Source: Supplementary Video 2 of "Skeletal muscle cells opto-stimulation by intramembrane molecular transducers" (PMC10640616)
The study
The authors load C2C12 skeletal muscle cells, fused into multinucleated myotubes, with Ziapin2, a light-sensitive azobenzene molecule that sits in the plasma membrane. They film the cells under pulsed light and compare this with electrical stimulation.

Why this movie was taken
It is one of three recordings at different light pulse frequencies (0.5, 1 and 2 Hz); this one is 1 Hz. Cells were grown on PDMS printed with fibronectin lines and differentiated for about ten days, then given 25 µM Ziapin2 for 10 min and moved to extracellular solution at room temperature. The view is a single grey transmitted-light panel, 20x objective, with no fluorescent marker. The stated protocol is cyan light (470 nm, 42 mW/mm²), 200 ms pulses in a 30 s train, starting 20 s into the recording and with filming continued for several seconds afterwards. No clock is printed and the frame interval is not stated; many frames are repeats. Scale bar 100 µm.

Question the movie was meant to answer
Do the myotubes move during the recording, and if so which ones, when, and how regularly relative to the light pulses?

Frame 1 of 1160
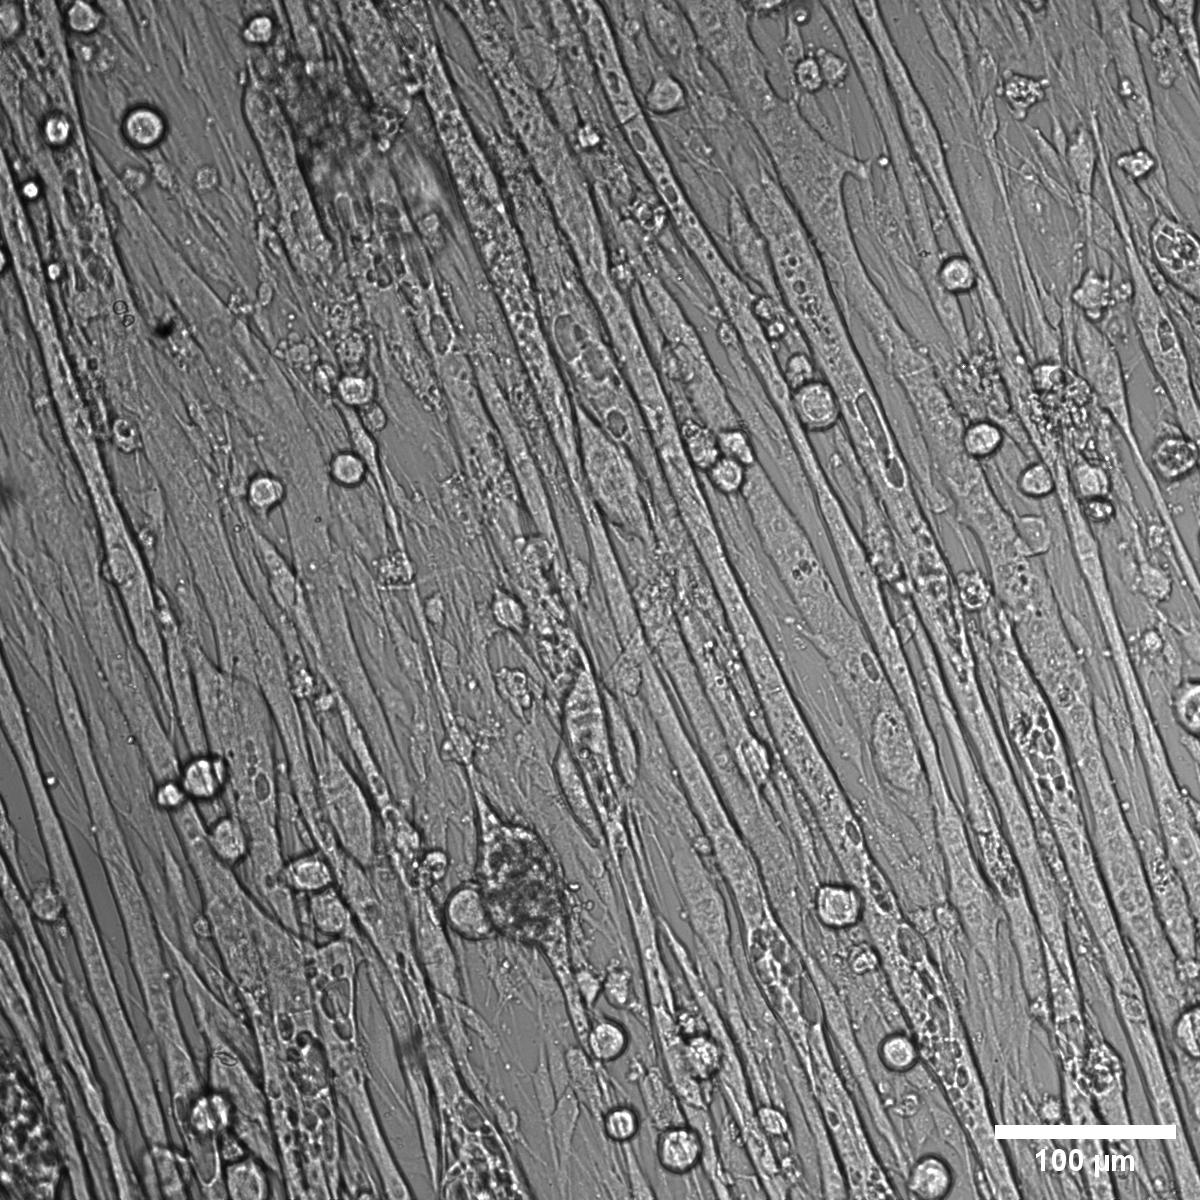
These C2C12 cells have built a sheet of skeletal muscle: myoblasts fused into long, multinucleated myotubes, most of them running parallel, as expected from guidance by the printed fibronectin lines. Thin, flat cells between them are probably unfused myoblasts. The refractile spheres are probably rounded, loosely attached or dying cells, and several myotubes are packed with vacuole-like compartments, so this mature culture is uneven in health.

In skeletal muscle, depolarization opens sodium channels and fires an action potential. The voltage sensor Cav1.1 then opens RyR1 in the sarcoplasmic reticulum, and the released calcium lets myosin pull on actin until SERCA pumps the calcium back. Ziapin2 acts upstream of this chain. In other cells, its trans form thins the membrane and raises capacitance; light-driven isomerization reverses this, giving a brief hyperpolarization and then a depolarization. The 1 Hz pulses test whether that swing can trigger contraction, which needs excitable membrane, working calcium release and assembled sarcomeres.

By the stated protocol the cells are still in the dark-adapted baseline, with Ziapin2 presumably mostly trans. The myotubes look extended and anchored, but one frame cannot show whether they are quiescent or twitching spontaneously, and sarcomere striations are not clearly resolved. Baseline movement must be checked before crediting any twitch to light.

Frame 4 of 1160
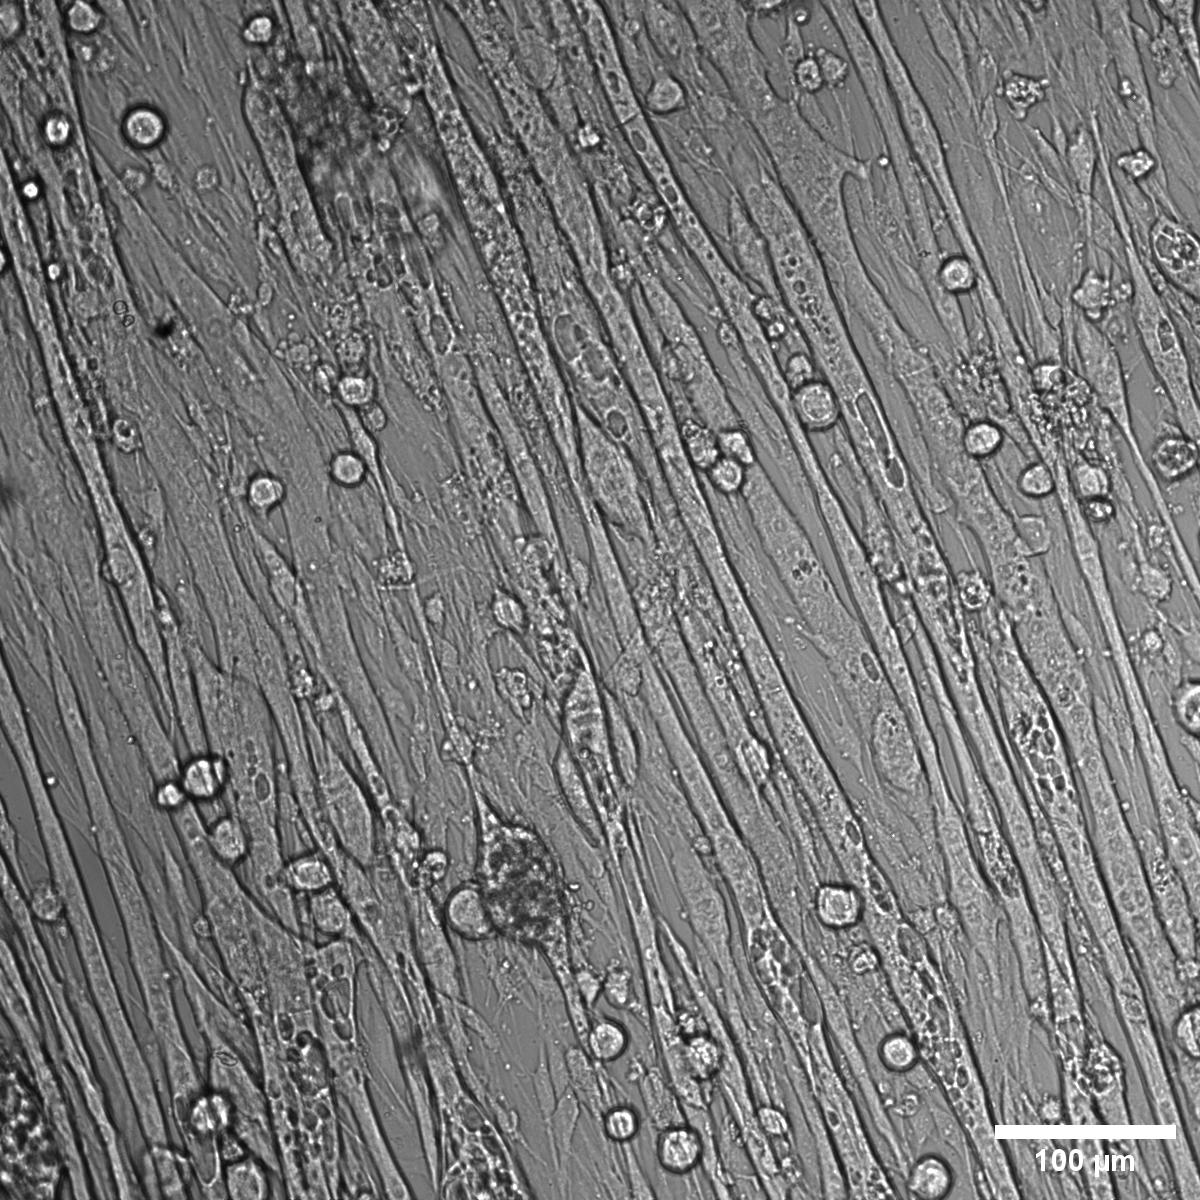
The myotubes stay mechanically still over this short stretch: their edges, the vacuole-like compartments inside them and the round cells resting against them all keep their positions, so no cell shows a twitch in progress. A contracting myotube would drag its own contents and its attached neighbours along its axis, and nothing here does that.

This fits resting muscle, in which cytosolic calcium is low and troponin-tropomyosin keeps most myosin off actin, but stillness cannot prove it: calcium and voltage are not reported, and a steady contracture or a non-contractile cell would look the same. The interval is also very brief, probably a fraction of a second if the recording lasts about a minute, and some of these frames may be repeats. It therefore begins the pre-light baseline without ruling out infrequent spontaneous twitches.

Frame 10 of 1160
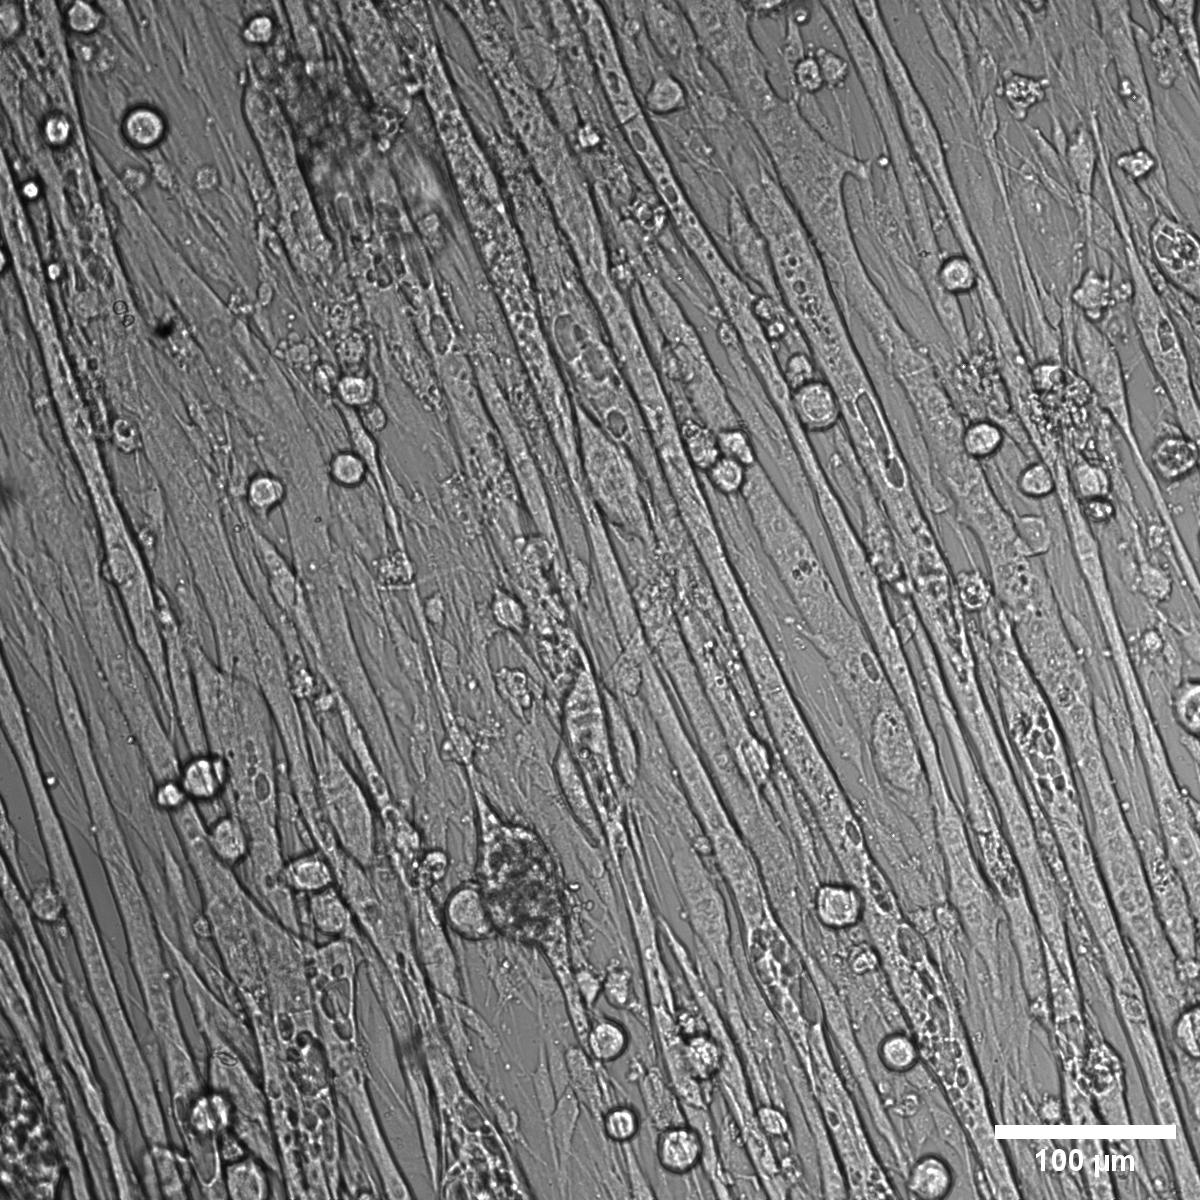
The myotubes remain mechanically quiet: the fibres, their vacuole-like contents and the round cells lying on them hold their positions, including the area of greatest image difference, where no cell shortens or tugs its neighbours. This lengthens the pre-light baseline a little, and without new information on calcium or voltage it still cannot separate relaxed, excitable muscle from fibres unable to contract.

The stillness does speak against continuous fast twitching or trembling across the sheet, though only weakly, because the interval is probably well under a second and includes repeated images. Cultured myotubes that beat spontaneously often do so at about one twitch per second or slower, so a pause between beats could easily look like this.

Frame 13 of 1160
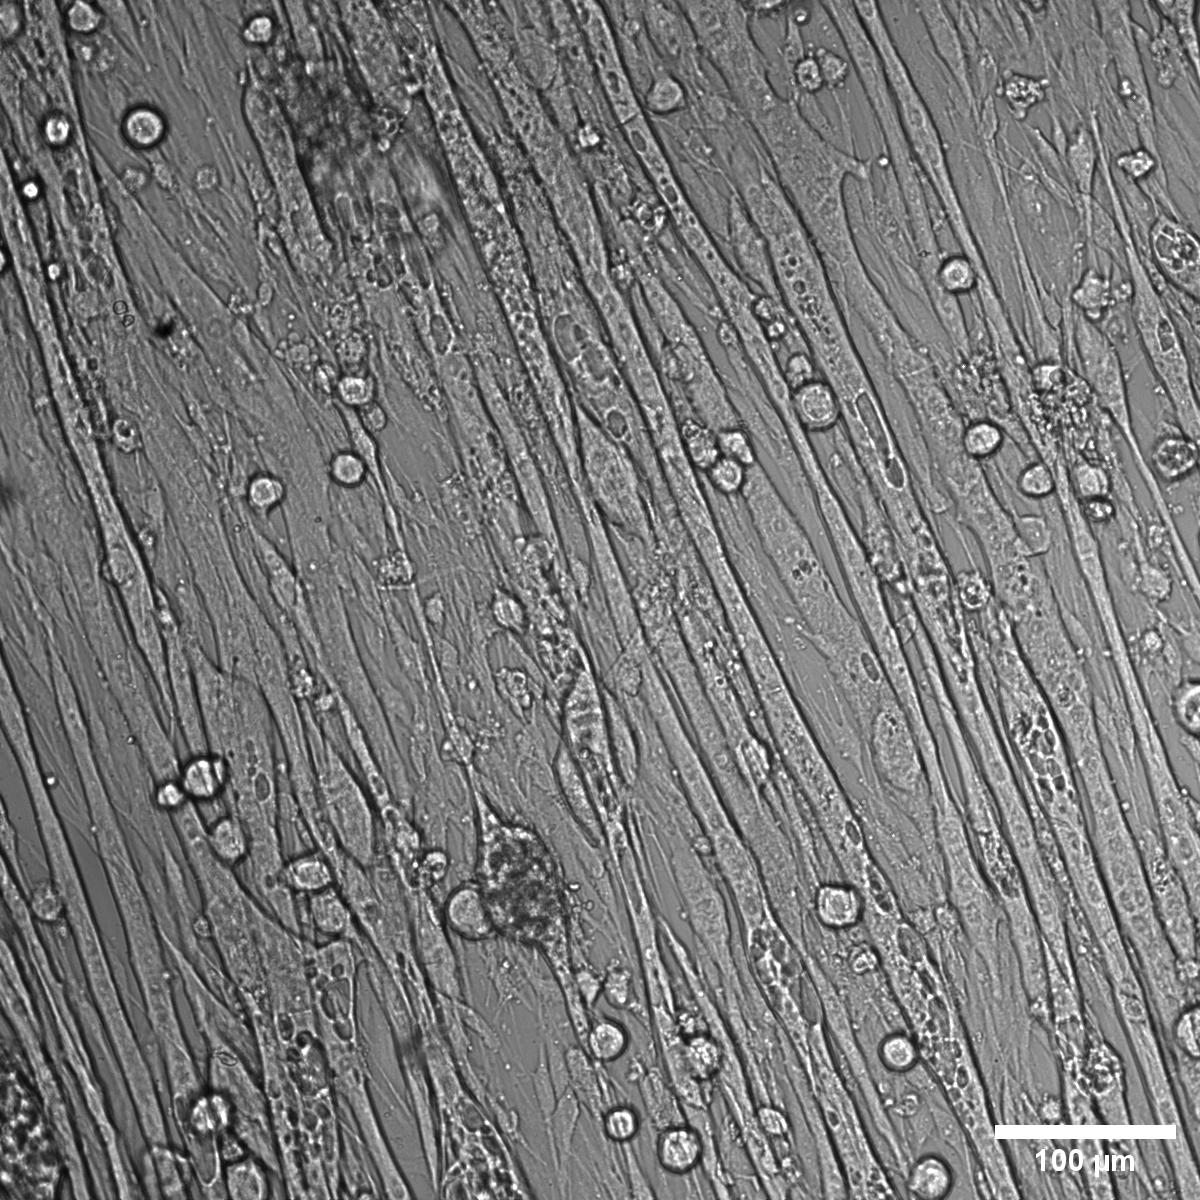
The myotubes are still at rest: no fibre shortens, and the vacuole-like compartments and attached round cells stay in place from frame to frame, including in the area that differs most, where the granular cluster and the fibres beneath it do not shift. Because that cluster and its neighbouring round cells sit on or against several fibres, they should be tugged by even a modest contraction below them, so their stillness argues against a visible local twitch there.

This adds only a few frames, some possibly repeats, to what should be the pre-light baseline. It does not show whether these fibres are relaxed and excitable or simply unable to contract, and a small calcium release or voltage change too weak to move the cell would go unseen.

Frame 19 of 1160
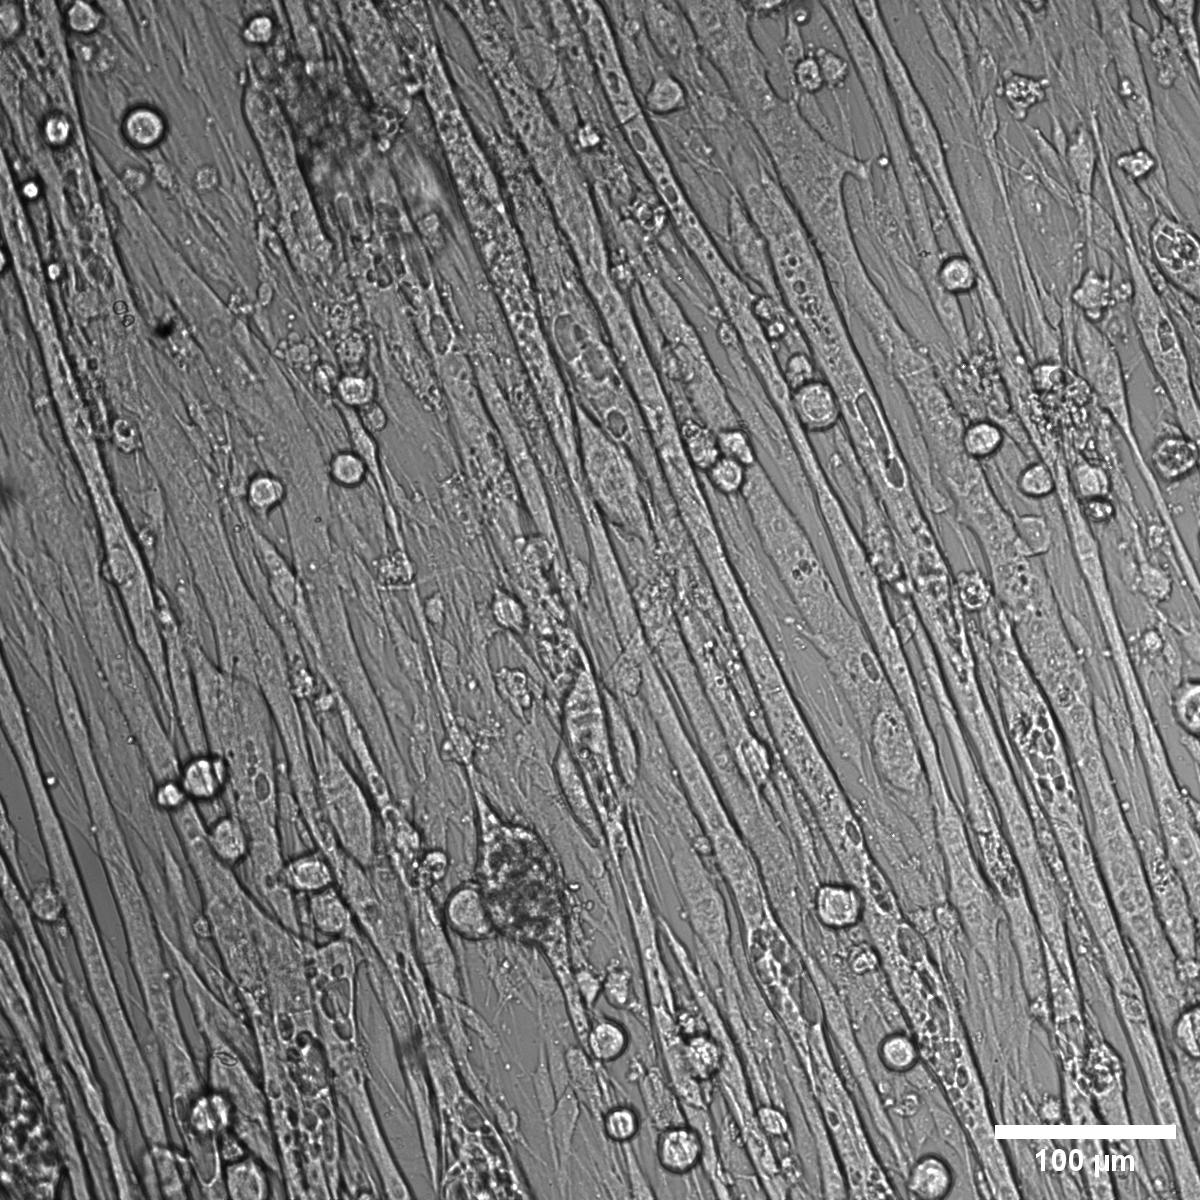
The myotubes remain mechanically at rest: the neighbouring fibres, including the heavily vacuolated ones, neither shorten nor slide past each other, and the round cells attached to them stay put.

If the recording lasts about a minute, the quiet baseline now adds up to roughly one second, about one period of the coming 1 Hz light train. Twitches of cultured myotubes typically take a few hundred milliseconds to rise and relax, so one is unlikely to have fitted unseen between these closely spaced images. This makes spontaneous beating faster than about 1 Hz less likely in the fibres seen here, but slower or sporadic twitching remains possible. The fibres' excitability is still untested, since relaxed muscle and muscle unable to contract would both look like this.

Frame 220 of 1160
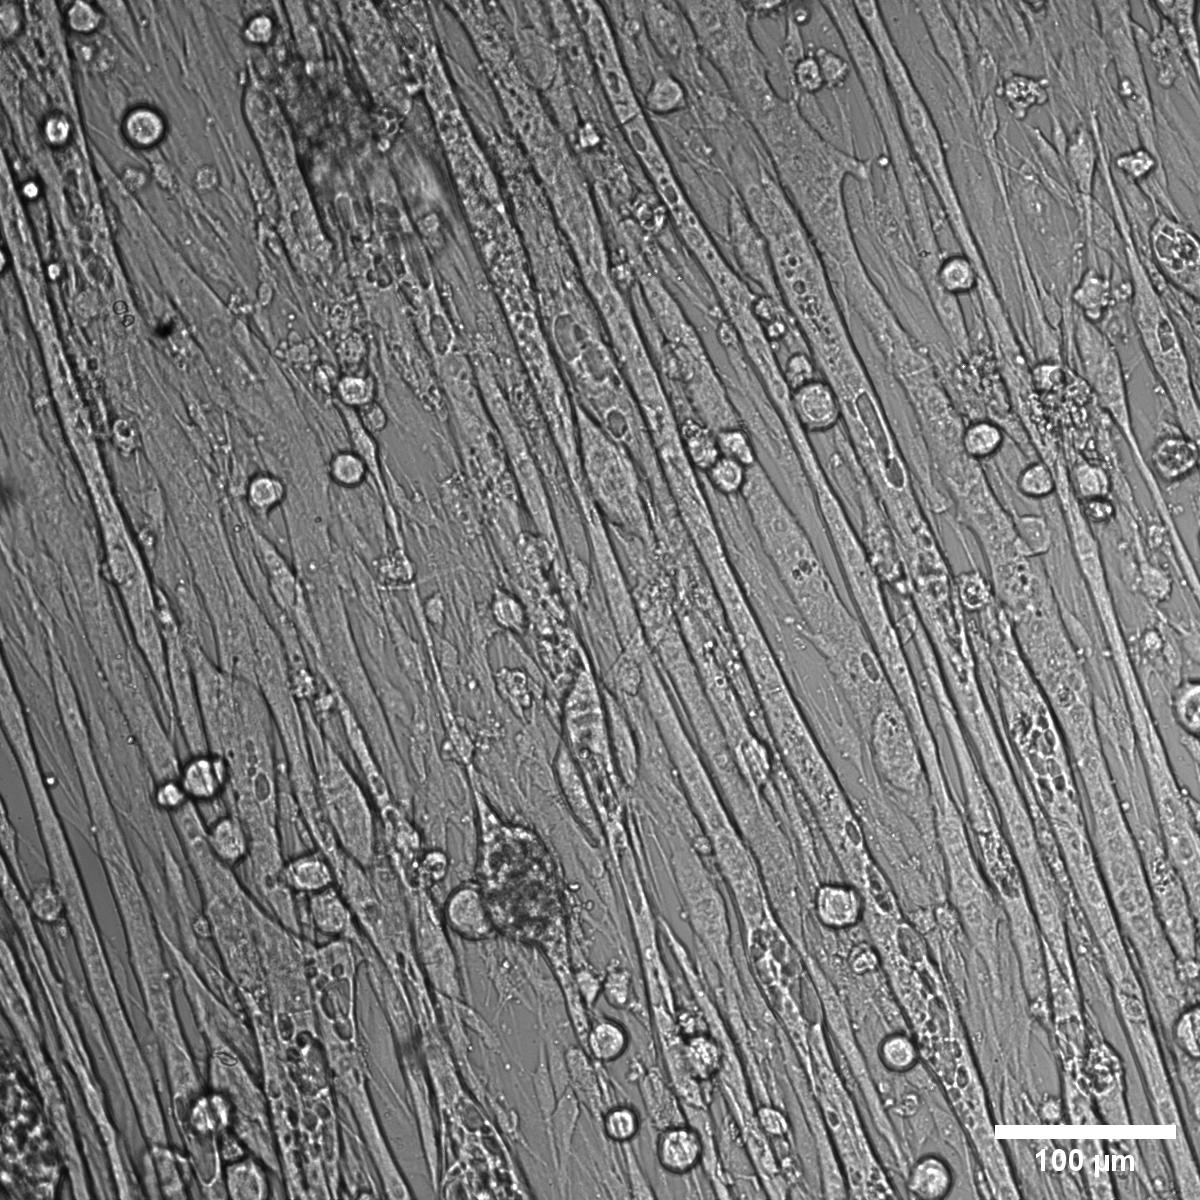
The myotube sheet is in the same mechanical state as before: fibres keep their length and spacing, vacuole-like compartments have not visibly swollen or collapsed, and round cells remain attached at the same sites. If the recording lasts about a minute, this is roughly 11 s in, still before the stated light onset.

No followed fibre twitches during the interval. Each stays within a few hundredths of a micrometre of its resting place, far below any contraction that would drag a neighbour. The upper granular cluster shimmers briefly several times, but faint edge shifts appear across the whole field at the same moments, which suits a vibration or focus jolt better than contraction.

The living change here is in small lobed cells lying on or between the fibres. Several slowly alter their outline over seconds, as one over the central vacuolated fibres does when a rounded lobe flattens. This is probably blebbing, in which cortical actomyosin pressure pushes the membrane out where it has come loose, and may mark loosely attached or dying cells. It precedes the light.

The unchanged fibre length argues against spontaneous beating, slow contracture or detachment in these Ziapin2-loaded myotubes. Whether they are excitable remains untested.

